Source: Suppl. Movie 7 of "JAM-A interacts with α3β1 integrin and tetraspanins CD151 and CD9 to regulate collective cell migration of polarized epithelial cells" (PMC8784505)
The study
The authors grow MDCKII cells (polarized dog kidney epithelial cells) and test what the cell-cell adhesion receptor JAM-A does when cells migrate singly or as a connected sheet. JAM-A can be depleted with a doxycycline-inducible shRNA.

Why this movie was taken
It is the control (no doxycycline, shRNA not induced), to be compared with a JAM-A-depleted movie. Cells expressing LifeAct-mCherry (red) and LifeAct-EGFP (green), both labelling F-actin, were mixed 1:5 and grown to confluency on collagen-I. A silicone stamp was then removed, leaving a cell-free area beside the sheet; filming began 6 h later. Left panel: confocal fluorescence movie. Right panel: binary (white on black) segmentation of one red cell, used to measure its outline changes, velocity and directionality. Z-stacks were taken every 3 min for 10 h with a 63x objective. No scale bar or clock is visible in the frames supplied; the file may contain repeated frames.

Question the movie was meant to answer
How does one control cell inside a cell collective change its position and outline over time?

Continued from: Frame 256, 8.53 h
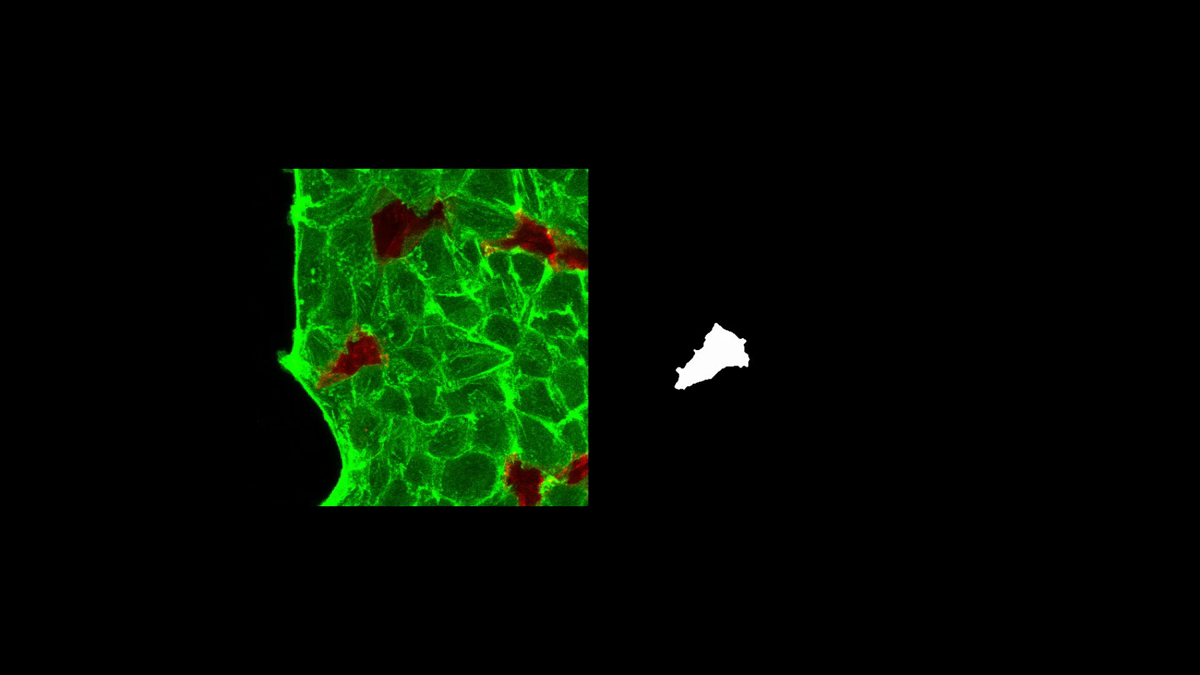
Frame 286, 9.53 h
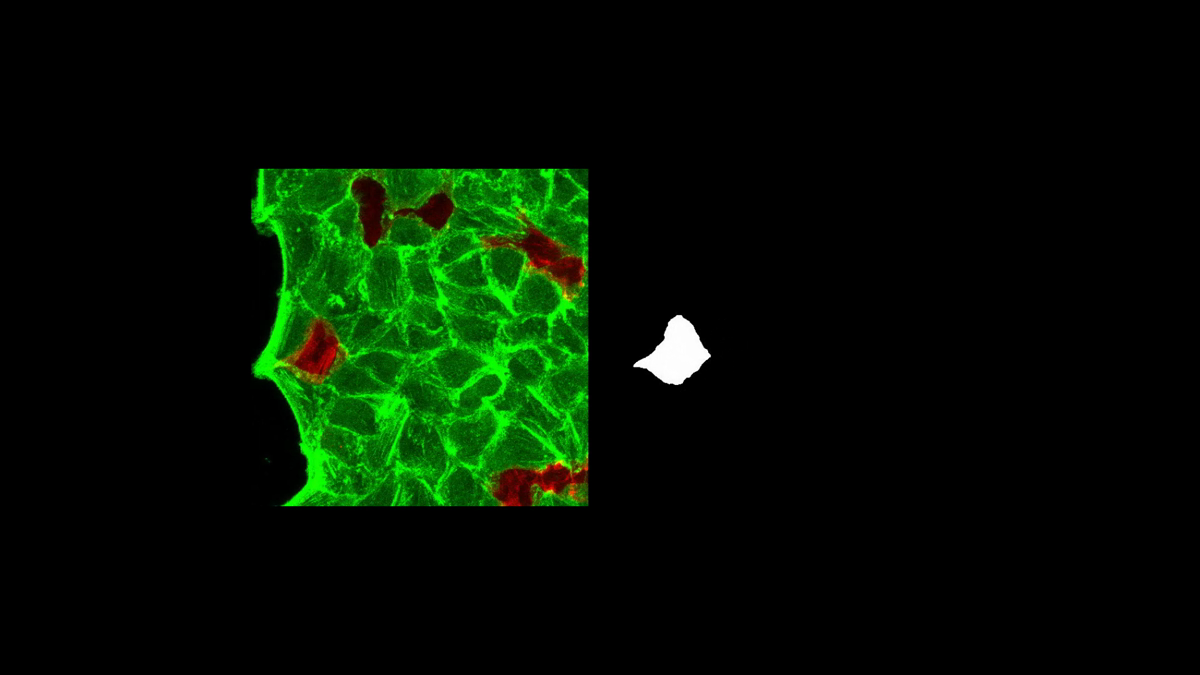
The sheet now advances at two leading sites, and the tracked cell moves up behind the nearer one. That leader pauses until about 8.86 h, then pushes on and sharpens into a corner where thick cables converge. A second corner with ruffles advances on the old leader's far flank. The old leader itself does not resume leading: its free edge moves only slightly and becomes the concave cable between the two sites.

The tracked cell moves steadily, almost straight gapward, by nearly two-thirds of its width. It gains on the near leader chiefly while that leader pauses, so transport by the leader alone probably does not explain its motion. Its broad process forks at 8.86 h, then narrows by 9.20 h to a tip reaching the leader's actin-rich corner. Bundles that ran into a rear spike around 9.1 h disappear as the spike retracts by 9.36 h, and parallel LifeAct-mCherry bundles strengthen across the broadening body, roughly along the margin, suggesting it now bears tension, perhaps through a junction with the leader.

Deeper LifeAct-mCherry cells move less, so the front is probably stretching the sheet. The two behind the old leader draw apart, leaving a narrow contact between them.

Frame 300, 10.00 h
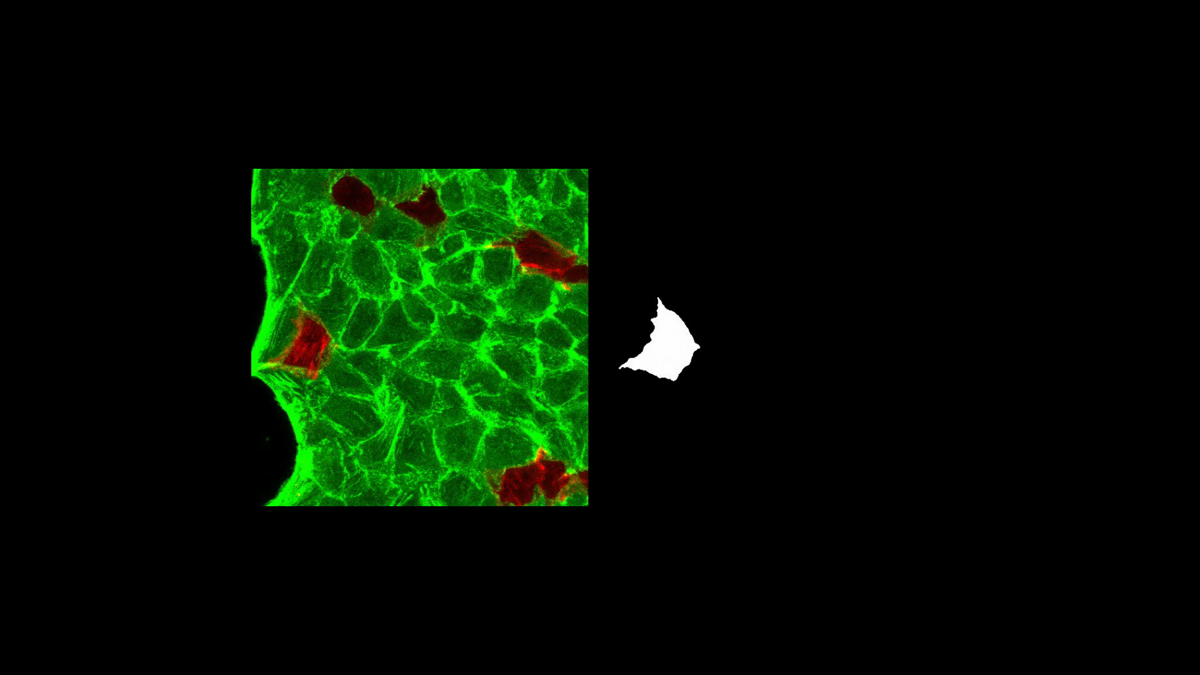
The sheet pulls its concave margin forward between the two leading sites, and the tracked cell travels with it. The cable there advances by about a quarter of a cell width and flattens; so does the tracked cell, gradually, gapward and slightly away from the near leader's corner. The nearest deeper LifeAct-mCherry cells shift similarly, so this step looks mostly collective. The leader reaches the edge of the imaged field, hiding any further advance.

The tracked cell keeps its process at the leader's actin-rich corner, and by 10.00 h a second spike appears along the margin. Its edge curves inward between them while bundles persist across its body, as expected of a contractile cell held at two sites, though the spike is too new to call anchored.

Behind the cable, a border between EGFP neighbours lengthens and straightens, suggesting junctional tension. One deeper LifeAct-mCherry cell retracts its tail by 9.83 h and becomes compact. Over ten hours, this control cell changes outline and polarity repeatedly, yet with pauses and one backward shift it still makes net progress gapward.

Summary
A migrating epithelium balances protrusion at its margin against actomyosin tension, which junctions share between cells. LifeAct shows both F-actin structures: ruffling lamellipodia at leading sites and thick, supracellular cables between them. Force and JAM-A activity were not imaged, so tension is inferred.

The sheet advanced throughout. One leader grew into a cable-flanked finger by about 5 h, then stalled. Its flanks caught up, leaving a gentle bulge by 7.5 h and a nearly straight front by about 8 h. New leading sites then arose on either side, near the tracked cell by 8.5 h and on the old leader's far flank by about 9 h. The old leader's own edge became the concave cable between them, which had moved forward by 10 h.

The tracked LifeAct-mCherry cell began with only a pointed protrusion at the free edge, and EGFP neighbours covered its whole front by about 0.5 h. It then travelled just behind the cable, pointing toward the old leader, stalling and slipping back around 4 h while the nearby cable also stood still, and later repolarizing toward the new leading site. By 10 h it carried strong actin bundles and touched the leader's corner. Collective transport probably explains much of its displacement, and its own protrusion some.

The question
This control cell moved about four mean cell diameters gapward in 10 h, roughly keeping pace with the local margin. Its path bowed toward the first leader (farthest from about 3.4 to 5.3 h), then came back to its starting level along the margin by about 7.9 h, with pauses and one backward shift. Net displacement was about 0.8 of the path length, so direction was persistent but speed uneven. Its outline changed much faster than its position: rounded (0 h), two-horned (3.68 h), compact with a tether (5.79 h), wedge-shaped (8.53 h) and concave between two spikes (10.00 h).

For this cell the answer is clear in relative units, but absolute speed is missing because no scale is shown. One cell cannot represent all controls. In the companion JAM-A-depleted movie the tracked cell starts farther behind the margin, so JAM-A's role needs many matched cells.

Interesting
First, the tracked cell lost the free edge by about 0.5 h yet kept pace with the margin. Neighbours may have exchanged places with it or slid over it. The loss is fairly certain, the mechanism not. Membrane and junction labels with side views through the z-stacks would distinguish these.

Second, leading sites turned over: the first leader stalled while cables straightened the front, and new sites formed on its flanks. Cable tension may restrain protrusion locally until Rac overcomes it, or follower cells may pull on a border cell and so elect the next leader, as found in other MDCK sheets (PMC6110746). I am confident of the turnover and less so of the cause. Laser-cutting the cable or activating Rac with light at one border cell, with a myosin reporter and traction maps, would test it.

Third, broad mixed-signal extensions repeatedly appeared where the cell met neighbours, including one pointing rearward during its stall, and a thin tether to the cable came and went. They may be cryptic lamellipodia and a lingering cadherin contact; squeezed membrane or projection overlap remains possible, so confidence is low. Basal-plane imaging with paxillin and E-cadherin, plus Arp2/3 inhibition, would help.

